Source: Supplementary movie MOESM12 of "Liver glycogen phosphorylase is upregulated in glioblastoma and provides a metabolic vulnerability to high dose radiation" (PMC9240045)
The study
The authors use shRNA to knock down PYGL, the liver isoform of glycogen phosphorylase, in human glioblastoma cell lines, expose the cells to ionising radiation, and compare growth, DNA damage, cell division, autophagy and metabolism with cells carrying a non-targeting shRNA (shControl).

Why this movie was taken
It belongs to a set following nuclei and cell division live in shControl and shPYGL U87MG cells, with or without radiation. This one shows irradiated shControl cells. The dose is not stated for this movie; 12 Gy is likely. Red is SiR-DNA, a live-cell dye that labels DNA; nothing else is labelled. Single panel, spinning-disc confocal (20x or 63x objective, not stated which). Methods give imaging within 72-96 h after irradiation, one image every 2 min. The file has 109 frames, about 63 of them distinct, so some are repeats. No clock or scale bar is given.

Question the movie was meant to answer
How do the nuclei of irradiated control cells behave over time, and if a cell divides, how does the division proceed?

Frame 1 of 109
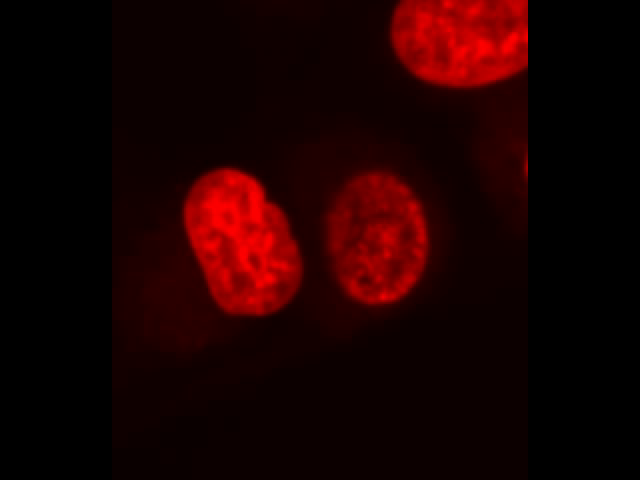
These are U87MG glioblastoma cells, irradiated up to three or four days ago and still able to make PYGL, the phosphorylase that releases glucose units from glycogen. Radiation breaks DNA, and checkpoints normally hold a damaged cell in G1 or G2 while it repairs. Glioblastoma cells often resume cycling with breaks left over; at mitosis, mis-repaired chromosomes or fragments can then lag, bridge or form micronuclei. SiR-DNA reports mainly chromatin, so the movie can test whether control nuclei stay intact, enter mitosis and separate their chromosomes cleanly, but it cannot show repair, glycogen or the spindle directly. In other human cells the dye itself can cause DNA damage responses and G2 arrest (PMC5962532), so radiation is not the only possible stress here.

At the start no cell is in metaphase or anaphase: three nuclei are largely in view, each with a continuous outline, and a fourth just enters at the edge. Two carry a mesh of dense and open chromatin, with dark gaps that probably include nucleoli, as in interphase. One of these is notched and two-lobed, which could reflect an earlier faulty division, a folded envelope or two overlapping nuclei. Its oval neighbour has finer, granular chromatin with clumps lining the nuclear edge. That could be early prophase condensation, possibly after release from G2 arrest, but a different focal plane or ordinary peripheral heterochromatin would look similar in a single frame.

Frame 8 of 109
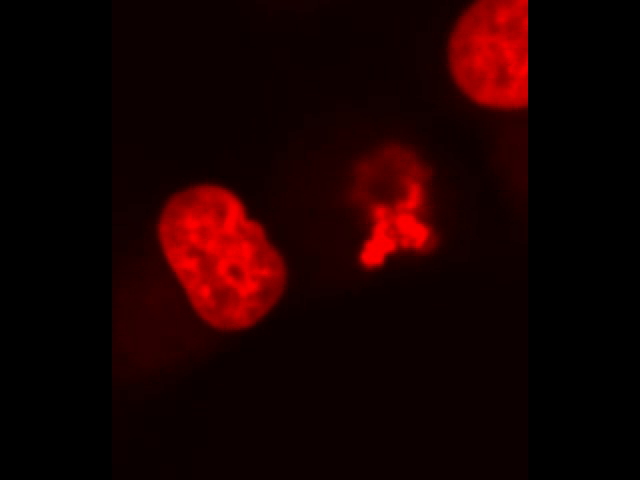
The oval nucleus has entered mitosis, which settles the earlier doubt: its fine chromatin was prophase. It first resolved into separate dense threads and dots, many lining the envelope, as condensin compacted the chromosomes. Its smooth oval outline then disappeared and the chromosomes gathered into a compact, irregular, branched mass at one end, with a dimmer ring of chromatin around a clear centre at the other. This is best read as prometaphase: the envelope has probably broken down, and spindle microtubules are capturing chromosomes and pulling them inward. The dim ring is probably chromatin out of focus, perhaps chromosomes circling the forming spindle. Pyknosis in a dying cell could also give clumps, but the orderly threads beforehand favour mitosis.

Entry implies that CDK1–cyclin B overcame any G2 arrest, but not that all breaks were repaired. Uneven gathering is normal this early, so it is not yet evidence of damage. The two-lobed neighbour keeps its interphase mesh and notch, making a transient fold less likely.

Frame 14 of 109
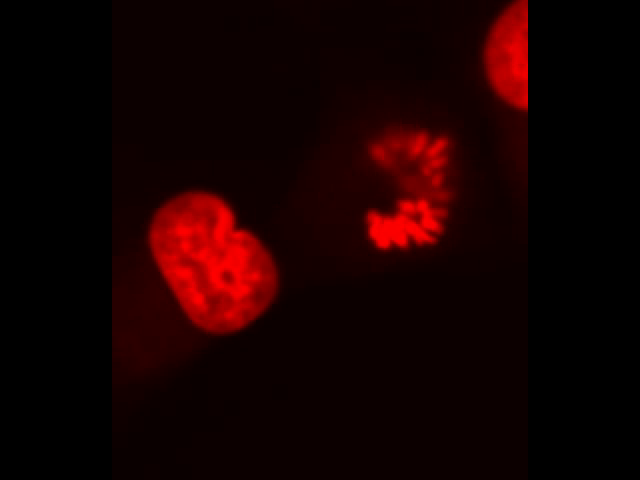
The dividing cell has advanced in prometaphase: its chromosomes have spread from the lopsided clump into an open ring of separate, short rods. The rods point outward around a chromatin-poor centre, as expected if spindle microtubules hold the centromeres inward while polar ejection forces, probably from chromokinesins, push the arms out. In other human cells such a ring around the early spindle helps chromosomes gain two-sided attachment before they align. The dim ring seen earlier was therefore probably part of this arrangement, and the resolved rods make pyknosis very unlikely.

This is not anaphase: the two denser groups are joined by a fainter arc, and their arms point away from each other rather than trailing between them. The ring's open side could be out of focus on a tilted spindle, or reflect a monopolar one; DNA alone cannot decide. The rearrangement fell between two distinct images; the preceding pictures are repeats, so they show no arrest.

The two-lobed neighbour stays in interphase, its notch now deeper, through envelope bending or rotation.

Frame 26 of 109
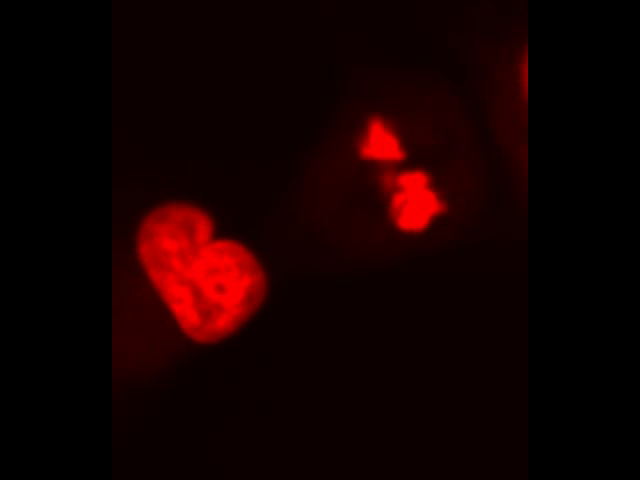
The dividing cell has lost its open chromosome ring, and its chromatin now forms two compact, unequal masses. The ring first broke into clumps with a thin arc, then its arms drew in until single rods could no longer be told apart. Spindle forces are probably pulling the chromosomes together, but no single, straight metaphase plate appeared in the sampled images.

This does not look like clean anaphase: the smaller triangular mass and the larger lobed one are not matching, parallel plates, and dim chromatin lies between them. Unequal segregation on a faulty or multipolar spindle, perhaps with lagging chromatin, would fit radiation damage. A ring turning edge-on could also show two cut ends in one optical section, and clumping before mitotic death remains possible. Whether the masses move apart or rejoin should help separate these.

The two-lobed neighbour keeps its interphase mesh while its notch deepens into a heart shape, so its envelope is still being bent or turned without visible chromosome condensation.

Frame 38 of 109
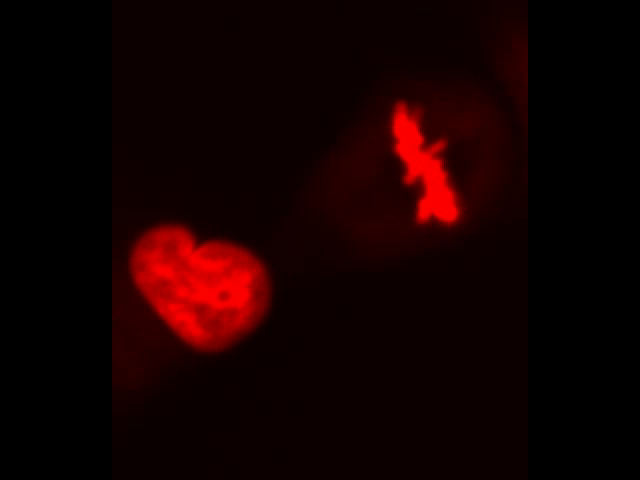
The dividing cell has gathered its chromosomes into a metaphase plate, or very nearly so. The two unequal masses rejoined through a continuous bridge of chromatin, which then narrowed into a longer, straighter band across the cell. The earlier masses were therefore probably two parts of one prometaphase ring seen edge-on, and the suggestion of unequal segregation no longer holds. Alignment between opposed poles also argues against a monopolar spindle; faintly darker zones on both sides of the plate probably mark spindle halves that exclude background dye.

The plate is still ragged: a rod-like arm projects from its middle on one side, a shorter one on the other, and its end is forked. These could be long arms of chromosomes whose centromeres are already aligned, or chromosomes still congressing. Until all kinetochores attach, the spindle assembly checkpoint should hold back anaphase; no sister separation is visible yet, and radiation damage cannot be inferred from the ragged edge alone.

The notched neighbour remains in interphase.

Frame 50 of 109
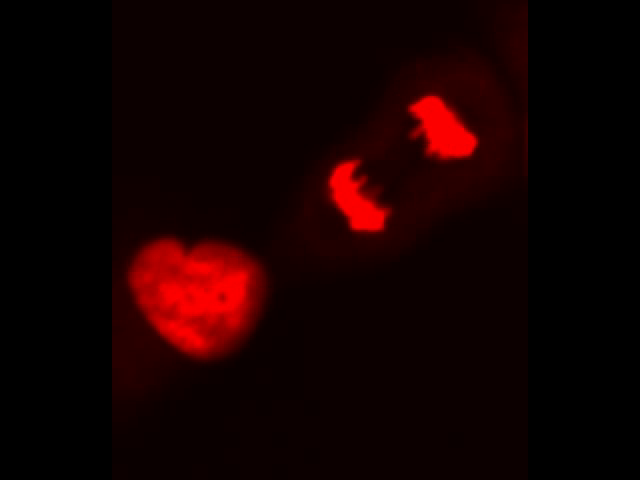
The dividing cell has passed the spindle checkpoint and entered anaphase, splitting its chromosomes into two sets of broadly similar size. The plate first tightened: its projecting arms drew in and its forked end closed, as expected once the last chromosomes align. APC/C–Cdc20 then presumably triggered destruction of securin and cyclin B, freeing separase to cut cohesin. Separation itself fell between sampled images and was already wide when next seen, so it was quick compared with the long alignment.

Both sets lead toward opposite poles and trail short arms into the midzone, the nearer one curving into a crescent, as expected when microtubules pull on centromeres. This two-way split argues against a multipolar spindle. No continuous bridge or isolated fragment lies between the sets in this optical section; the longest trailing arms could be ordinary long chromosomes or slightly delayed ones. Thin DNA threads or small unrepaired breaks would still escape detection.

The notched neighbour remains in interphase.

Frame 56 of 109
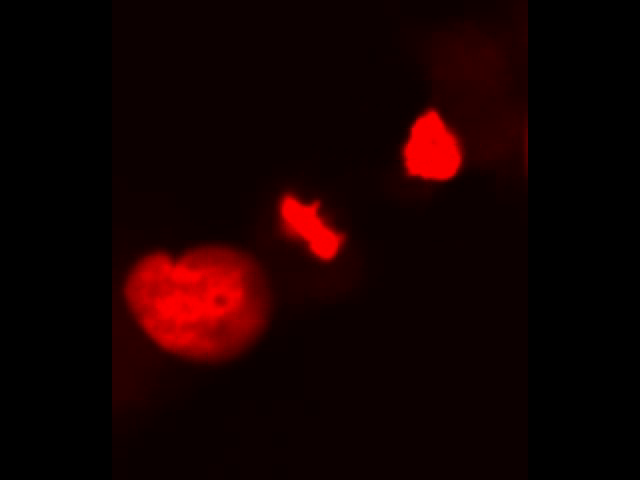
The dividing cell has moved into late anaphase or early telophase and is now dividing its cell body. The faint background dye that surrounded both chromosome sets as one continuous cytoplasm in early anaphase now lies in two separate pockets, one around each set, with almost none between them in this plane. A cleavage furrow has therefore probably cut deep, presumably driven by a contractile actomyosin ring; neither ring nor membrane is labelled, and a thin bridge could remain.

The sets are about a third farther apart and more compact. Spindle elongation, with antiparallel midzone microtubules sliding apart, probably contributes, though the poles are unlabelled. Most trailing arms have been drawn in, so those seen earlier were probably long or slightly delayed arms rather than chromosomes left behind. One short arm still projects toward the midzone from the nearer set, but no DNA bridge or isolated fragment is visible.

The nearer set forms a narrow bar and the farther one a broader, pear-shaped mass. Unequal segregation could explain this, but so could tilt, with one disc seen edge-on and the other more face-on.

The neighbour stays in interphase; its nucleus is rounder and still notched, so its heart shape was partly a reversible deformation or rotation.

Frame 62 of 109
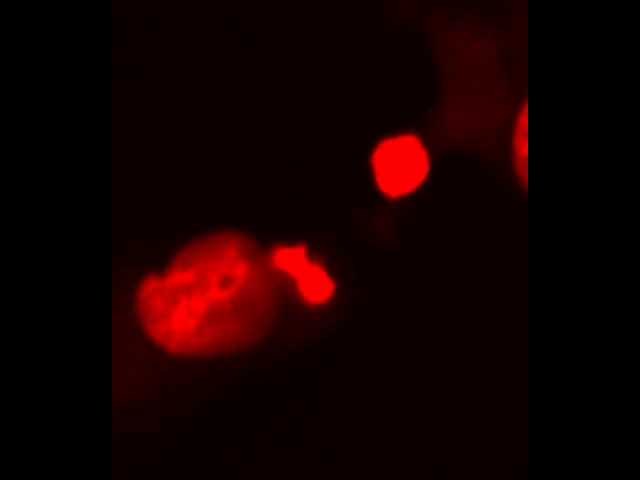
The dividing cell is probably in telophase: its two chromosome sets have stopped moving apart and are instead rounding up into compact masses. Their separation is about the same as before while the axis between them has turned, so spindle elongation has probably ended and the daughters are shifting as a pair. The farther set has lost its pear-shaped point and become nearly round, and the thin arm on the nearer set is gone. In other human cells, BAF binds the chromosomes into a single mass at this stage so that one envelope forms around it; that may be starting here, but no envelope is labelled. Chromatin is still dense, with no sign of decondensation.

The nearer set is now pinched into two joined lobes. This could foreshadow a lobed nucleus, or be a bent disc seen edge-on. A very faint patch between the sets is more likely cytoplasmic dye than lagging DNA, and no bridge or micronucleus is visible.

The notched neighbour turns and reshapes but remains in interphase.

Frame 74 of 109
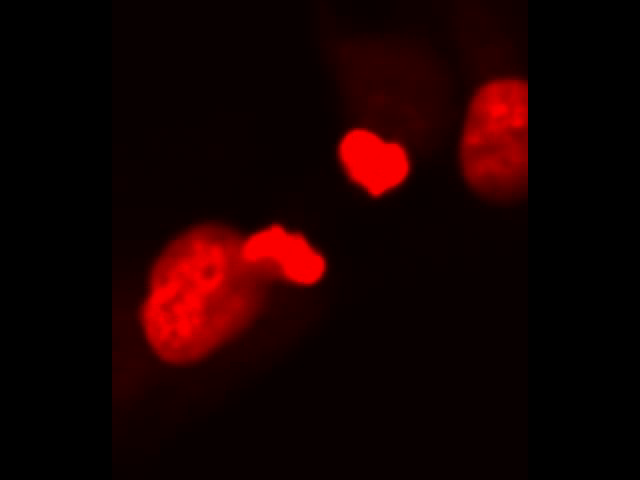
The two daughter chromosome sets remain in telophase, and each is now indented on the side facing away from its sister: the nearer set curves into a thicker crescent and the farther one becomes heart-shaped. The indentations probably mark where each centrosome and its microtubules sit as the chromosomes merge into one nucleus. This makes the nearer set's earlier pinching more likely a curved disc than a split nucleus.

The sets first moved slightly farther apart, then closer together, so I placed the end of separation too early. The return could reflect spindle disassembly and daughters flattening, or tilt. Both masses are somewhat larger, perhaps from early decondensation, but saturated signal hides their texture.

The farther set's point toward its sister sharpened, then became blunter, while the faint patch just beyond it thinned to a streak and disappeared. The patch was dimmer than that daughter's cytoplasm, so it was probably cytoplasm left behind the furrow rather than a chromosome. A trailing arm or a DNA thread too thin to see could still have drawn out the point, but no DNA bridge or micronucleus is visible.

The neighbour keeps its interphase mesh and its notch is hard to find, but beside the mesh its outline now includes a dimmer, smoother region. Deformation could hide the notch; so could a two-lobed nucleus that has tilted and carried part of itself out of focus. The crescent at its edge probably just overlaps it.

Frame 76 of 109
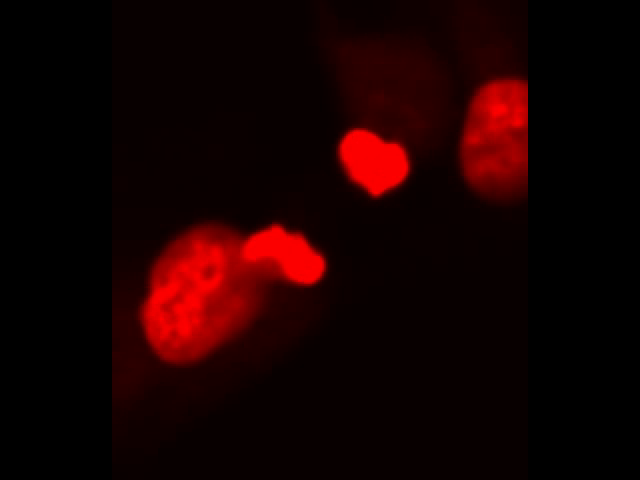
The daughter chromosome sets show no further step through telophase: the nearer crescent, the heart-shaped farther set and its blunt point toward the sister all keep their form and spacing. Even the fine chromatin mesh of the interphase neighbour is unchanged, so these pictures are almost certainly repeats of one time point. They therefore cannot show that the daughters have paused or that nuclear reassembly is slow after irradiation.

The chromatin of both daughters is still dense, and no bridge or separate micronucleus is visible between them. Because this is probably the same moment seen again, it adds no support for clean segregation beyond the previous note. It also leaves open whether the daughters' slight enlargement was early decondensation; continued swelling and a return of interphase texture would support that.

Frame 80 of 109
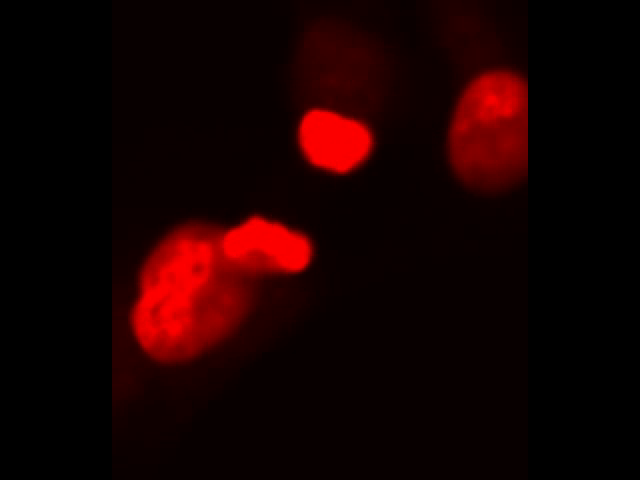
The daughters are moving through telophase, their chromosome sets filling out into smoother, more compact nuclear masses. The farther set has almost lost the notch on its pole side, and its point toward the sister is now a low corner. The nearer crescent is thicker and more even, with dimmer chromatin in its hollow that suggests a cup-shaped mass partly out of focus. A sealed envelope importing proteins, together with early decondensation, could cause this swelling; turning could also hide the notch, and saturated signal conceals the texture.

The farther daughter has shifted more than the interphase nuclei, turning the axis between the sisters and bringing them slightly closer. The faint patch on its pole side moved too; if this is its cytoplasm, the whole daughter is probably repositioning as it spreads.

The blunting point weakens the case for a persistent DNA tether; no bridge or separate micronucleus is visible. The once-notched neighbour remains in interphase.

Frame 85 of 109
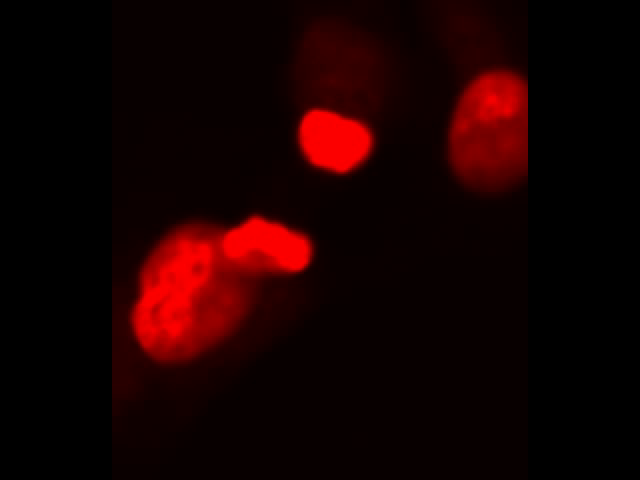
The daughter nuclei take no visible step beyond telophase here: the nearer crescent with dimmer chromatin in its hollow, the compact farther mass and the spacing between them are all unchanged. The interphase neighbour's chromatin mesh also matches down to its small dark gaps, although chromatin in a living nucleus normally shifts over a few minutes, so these are almost certainly repeats of one time point. The interval therefore says nothing about how fast irradiated daughters rebuild their nuclei, and is no sign of arrest.

The farther daughter's repositioning cannot be followed further, and whether swelling or rotation smoothed its notch remains open. Both daughters' chromatin is still dense, and the absence of a visible bridge or separate micronucleus is the same observation as before, not fresh support for clean segregation.

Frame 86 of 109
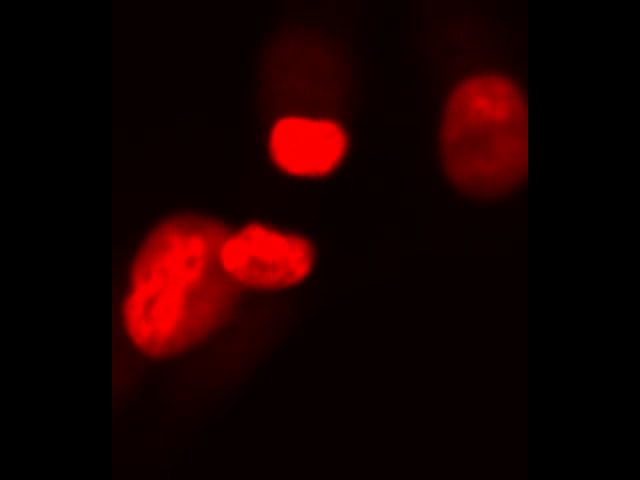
The nearer daughter is leaving telophase and rebuilding an interphase-like nucleus. Its crescent has filled out into an oval with a continuous rim, and the once dim hollow now holds mottled chromatin with small dark gaps. This is the texture I was waiting for, and it supports real decondensation. Condensin activity has probably fallen as mitotic phosphorylations are removed, while a resealed envelope imports protein and swells the nucleus. A focus shift could add to the effect by bringing the cup's far side into view, but would not readily explain the newly mottled dense part.

The farther daughter's chromatin is still almost uniformly dense, yet its outline has grown at each new image and is now about a third larger than in early telophase. Its nucleus is therefore probably swelling too, though flattening could add to this; the sisters differ mainly in how open their chromatin looks. That could be a true lag, or greater thickness with saturated signal. Its pole-side notch is shallow but visible again, so turning explains at least part of the earlier smoothing. Its corner toward the sister has flattened, further weakening the tether idea.

The nearer nucleus keeps a small peak toward its sister, but no bridge or separate micronucleus is visible.

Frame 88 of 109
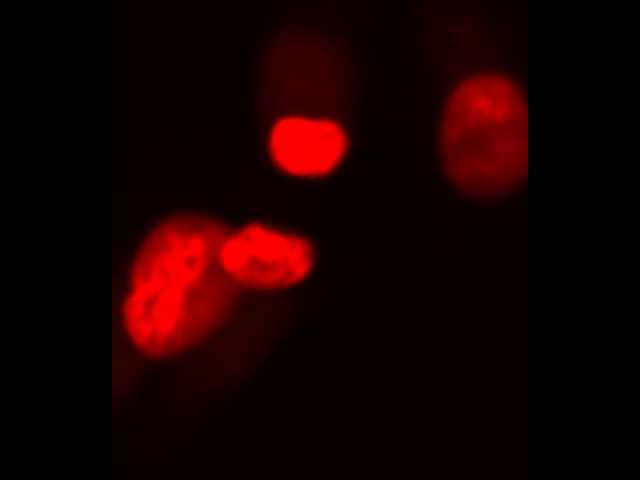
The daughters show no further nuclear rebuilding here: the nearer one keeps its mottled chromatin, dark gaps and small peak toward its sister, while the farther one stays almost uniformly dense with a shallow pole-side notch. The interphase neighbour's mesh also matches gap for gap, so this is almost certainly one time point repeated, and the apparent standstill is not a pause in mitotic exit.

The difference in texture between the sisters therefore still rests on a single moment. It cannot yet show whether the farther daughter, which has been enlarging since early telophase, opens its chromatin later or only looks denser because it is thicker in this plane and its signal saturated. If the lag is only one of timing, it should go on enlarging and become mottled at later time points. If it stays compact, tilt, unequal DNA content or a failing daughter would need to be considered.

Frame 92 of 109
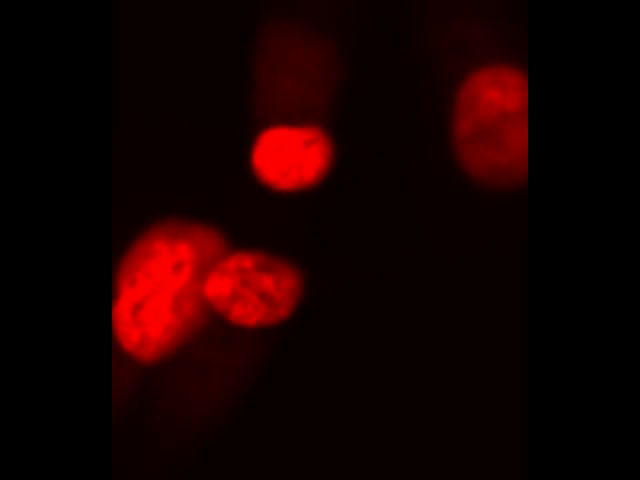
The nearer daughter has largely returned to an interphase-like nucleus. Its dense crescent has opened into an oval that is mottled throughout, slightly larger and dimmer, as expected when chromatin decondenses and spreads through a growing envelope. The dark gaps between its clumps may include re-forming nucleoli. One dense clump remains at the end touching the interphase neighbour; it could be heterochromatin, late-opening chromatin or signal added by overlap. Its peak toward the sister has smoothed away, leaving little to suggest a DNA tether.

The farther daughter is now following: it is rounder and slightly larger, with a clearer dark cleft near its pole-side edge and the first faint mottling. This favours a difference in timing or thickness over a failing daughter, although most of its chromatin still looks uniformly dense, partly through saturation.

The sisters have moved somewhat farther apart, probably as the daughters spread. Neither shows a separate micronucleus in this plane, and the once-notched neighbour remains in interphase.

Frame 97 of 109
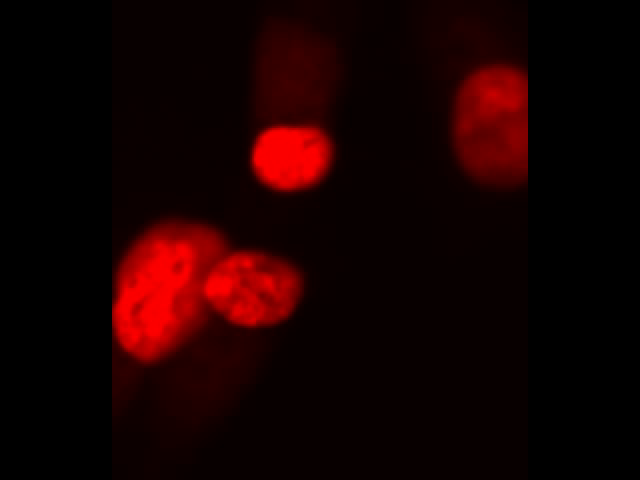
The daughters make no visible progress in rebuilding their nuclei over this interval. The nearer one keeps the same mottling, dark gaps and dense clump, and the farther one the same cleft in mostly uniform chromatin. The interphase neighbour's mesh also matches gap for gap, so this is almost certainly one time point repeated. It neither shows a stalled mitotic exit nor tests whether the farther daughter will catch up.

The held image does bear on cytokinesis. Faint background dye, probably in cytoplasm, extends from each daughter nucleus away from its sister, while only a very faint haze, much dimmer than either patch, lies between them. That fits two cell bodies that stayed apart after furrowing and are spreading away from each other, although the patch beside the nearer nucleus could partly belong to the interphase neighbour. The haze could be glare from the bright nuclei or a thin intercellular bridge, so final abscission cannot be judged.

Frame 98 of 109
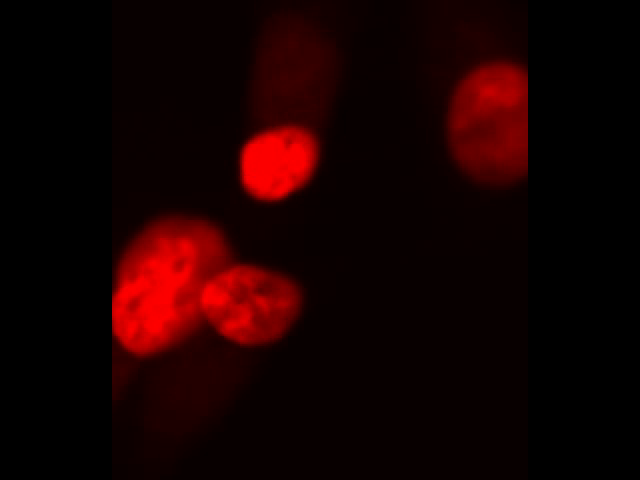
The nearer daughter continues towards interphase, and its sister follows more slowly. The nearer nucleus is slightly larger and dimmer, and its small dark gaps have broadened into wider chromatin-poor areas between fewer bright clumps. This fits chromatin still loosening as the envelope grows, with nucleoli perhaps re-forming in the gaps. Its dense end clump moved with it while the interphase neighbour barely shifted, so the clump is more likely the daughter's own heterochromatin or late-opening chromatin than signal added by overlap.

The farther daughter has turned, carrying its dark cleft round, and is now a plumper oval. A few gaps have appeared near its sister-facing edge, supporting delayed decondensation, but most of its chromatin remains dense or saturated, and rotation may have exposed some of this texture.

The sisters are slightly farther apart, probably because the daughter cells are spreading and pulling on their nuclei. No bridge or separate micronucleus is visible in this plane.

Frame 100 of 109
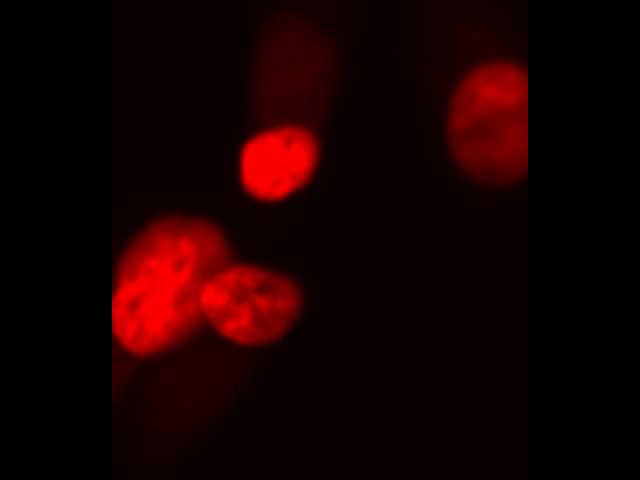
The daughters take no visible step towards interphase here: the nearer nucleus keeps its wide chromatin-poor areas and dense end clump, and the farther one keeps its cleft and the few gaps near its sister-facing edge. The interphase neighbour's chromatin also matches gap for gap, so this is almost certainly one time point repeated. It shows neither a stall in decondensation nor whether the farther daughter will catch up.

The held image does let the nuclei be compared. Both daughters are still clearly smaller in outline than the interphase neighbour. New G1 nuclei are expected to be small, because each holds half the replicated DNA and its envelope is still growing. The neighbour could be later in the cycle, flatter, or enlarged by extra DNA after irradiation, and a single optical section of partly saturated signal cannot measure DNA content. The size gap is therefore no evidence that the daughters lost chromosomes.

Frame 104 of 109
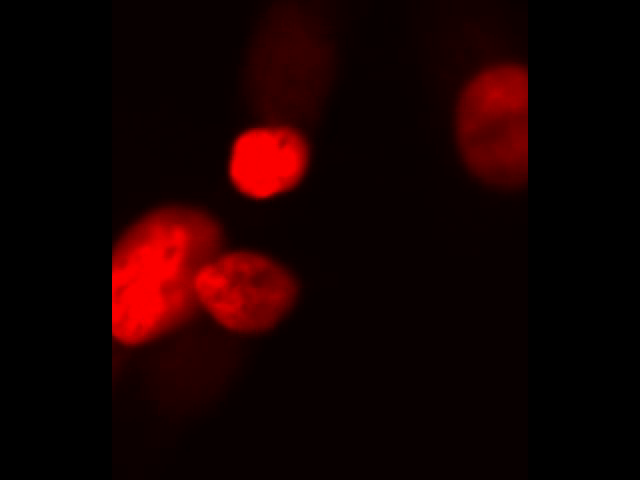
The nearer daughter probably goes on opening its chromatin, while its sister shows no clear progress. The nearer nucleus's coarse clumps have broken into a finer mesh with softer gaps, and it is slightly dimmer and at most slightly larger. This fits chromatin spreading through a still-growing envelope. The dimming alone is weak evidence: the interphase neighbour touching it stays as bright, but another interphase nucleus at the edge of view dims by about as much, so focus could contribute. The dense end clump persists but is smaller and less solid, favouring late-opening chromatin over a stable heterochromatin block.

The farther daughter keeps its cleft, but the few gaps near its sister-facing edge have gone and it has not clearly grown. I gave those gaps too much weight as evidence of delayed decondensation; rotation or focus probably exposed them, and saturation still hides most of its texture. A real lag, a thicker nucleus or unequal DNA content all remain possible.

The sisters have come closer again as the nearer nucleus shifted along with its neighbour, so their spacing reflects cell movement more than division. No bridge or separate micronucleus is visible.

